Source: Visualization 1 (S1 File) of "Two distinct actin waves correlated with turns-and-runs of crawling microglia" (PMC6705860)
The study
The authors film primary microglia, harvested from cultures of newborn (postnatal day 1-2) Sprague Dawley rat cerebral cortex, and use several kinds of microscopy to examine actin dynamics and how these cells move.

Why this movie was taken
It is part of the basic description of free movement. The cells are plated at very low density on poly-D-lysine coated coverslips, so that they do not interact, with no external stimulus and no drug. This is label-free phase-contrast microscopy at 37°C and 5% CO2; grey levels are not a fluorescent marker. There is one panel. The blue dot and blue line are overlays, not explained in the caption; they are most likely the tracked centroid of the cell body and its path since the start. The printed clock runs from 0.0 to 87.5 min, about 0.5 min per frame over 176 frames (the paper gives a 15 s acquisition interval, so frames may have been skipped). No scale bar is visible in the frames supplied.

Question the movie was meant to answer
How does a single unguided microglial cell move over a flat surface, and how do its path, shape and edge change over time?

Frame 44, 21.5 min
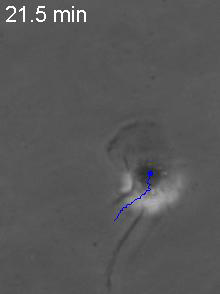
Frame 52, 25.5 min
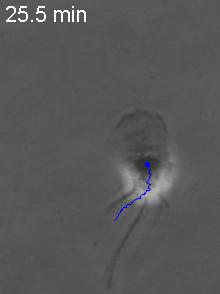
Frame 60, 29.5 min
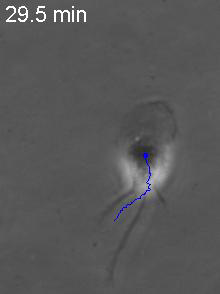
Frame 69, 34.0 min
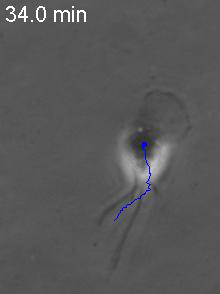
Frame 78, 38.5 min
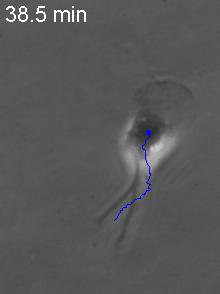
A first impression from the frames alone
Rear processes seem to appear roughly opposite the current or recent front, and to swap sides when the front swings. Seen: the short process fades to about half by 18 min as the front begins swinging away from the old flank. It extends outward again at about 27-33 min while the front swings toward the old flank, the opposite side. It lets go at about 40 min as the front swings back. The third process, on the old-flank rear, appears at about 25 min after the front had pointed away from the old flank, and shrinks to a stub and vanishes by about 38 min, after the front points toward that flank. The tapered tail at 51-60 min lies opposite the side-facing front and shortens as that front is replaced. Known: front Rac/Arp2/3 activity and rear Rho/myosin activity usually inhibit each other and sit at opposite poles. Inference: the rear pole may rotate with the front, so each strand marks where the rear was. Passive trailing behind the body could explain the third process and the tail, but explains the outward extension of the short process less well.

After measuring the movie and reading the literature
Rear strand regrows as microglial front swings away
In one crawling microglial cell, one thin rear strand drew in when the cell's front swung towards its side and grew back out along the same line when the front swung away, but the cell's long tail did not follow this pattern and the other strands look merely left behind as the cell moved on.

A microglial cell crawling on plain coated glass pulls thin strands behind it while its broad front swings from side to side. The first reader suggested that the strands form opposite the front and swap sides with it. I followed the strand tips against the substrate, which does not drift, and measured the front's direction.

One strand of the four followed behaves remarkably. The short rear process was first left behind by the body, then drew in as the front swung towards its side (15-22 min). From 24 to 32 min, as the front swung back, it grew away from the body by about 28 px, roughly 14 um, along the earlier line and to the same endpoint. It let go at 40-43 min, when the front swung towards it again. Between 15 and 46 min its tip position mirrored front angle (r = -0.98), but that is about three reversals in one cell. Trailing alone cannot produce the outward growth.

The other strands are more ordinary. The third process and the side tail have fixed tips while the body moves off, and are then pulled in, the third at the body's own speed. In all, four of five withdrawals followed a front swing towards the strand's side. The long process is the exception: it shortened steadily from 26 min while mostly within about 30 degrees of the point opposite the front, in the same minutes that the short one grew. Tip velocity showed no relation to opposition in either strand (r = 0.11 and -0.05).

Another cell, in S4, also withdraws a rear strand on the side its front approaches. Its new tail is probably passive. I found no second regrowth; the other two movies opened cannot test it.

The cause is untested. No reporter was imaged, and a Rho/myosin rear pole should contract, whereas the striking event is extension. I favour passive strands on fixed anchors, with one refilled along a surviving fibre or track. That fibre is inferred: I looked for it in the gap and saw none. Chance timing remains a real rival.

The source paper pictures the strands in Fig 1C and 1D but does not discuss them in the passages read. The earlier microglia zigzag study saw no noticeable correlation between tail shape and direction, and cites alternating rear retraction in keratocytes. Front-to-rear Rac-Rho coupling is known. What is new is one mirrored regrowth, worth testing in many cells with a membrane or adhesion marker.

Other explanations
1. Rear pole set by Rac/Rho rotates with the front and strands mark it (first reader), about 15%. For: r = 0.90 between short-tip position and opposition. Against: high rear Rho/myosin should contract, yet the strand extends; the long process, near the same pole, shortens in the same minutes; velocity does not follow opposition. No reporter.
2. Exchange of material or tension between sister strands, about 15%. For: long-process withdrawal begins within about 2 min of short-process regrowth (24-26 min). Against: one coincidence; the long tip was outside the frame at the first withdrawal, so that could not be tested.
3. Independent growth and withdrawal of each tip, matching the front by chance, about 20%. For: only about three reversals; the long strand's tip shows a branched foot at about 70-75 min. Against: the close zero-lag mirror.
4. Purely passive trailing: rejected for the short process's regrowth, supported for the third process and side tail, and likely for S4's new tail, whose bead moves broadly with a background ring (bead +27,-24 px; ring +34,-18 px, frames 132-140; ring tracking fails later).
5. Focus, halo or overlay artefact: unlikely. The speck stays visible, the overlay was masked, and the growing tip shows in raw frames 50-71.

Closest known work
Nearest opened paper: PMC3110194 (by keyword; earlier study of zigzag crawling in microglia). Same: cell type, zigzag motion, tail-like rear projections. It says the projections' shapes show no noticeable correlation with speed or direction, which speaks against a general rule. It also describes Barnhart et al.'s keratocyte 'bipedal locomotion', where rear retraction on one side is out of phase with the other: the closest known kind, but in another cell type; that paper itself was not found. Left as new: one thin strand regrowing outward on its old line, mirrored to front angle.
PMC7380942 (opened by keyword): Rho/Rac waves from the front reach the rear and precede its retraction; no strand regrowth in the passages read.
PMC13279283 (opened by keyword): local Rac activation turns on Rho at the opposite side; supports front-rear coupling but predicts contraction there.
PMC7265309 (abstract only): dendritic cells retract protrusions remote from the microtubule organizing centre through RhoA; not tied to front swings in the abstract.

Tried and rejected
A general rule that strands extend opposite the front (long process breaks it; 1 of 4 strands grew). Third process and side tail as active growth (tips fixed, then drawn in). A visible leftover thread in the gap (none above noise). S4's new tail as active growth (its bead moves roughly with the background). Automatic front angle after 46 min (it followed the tail; not used in correlations). Velocity against opposition gave no relation (short r = 0.11, long r = -0.05). The first run of the front-angle script failed and was repeated.

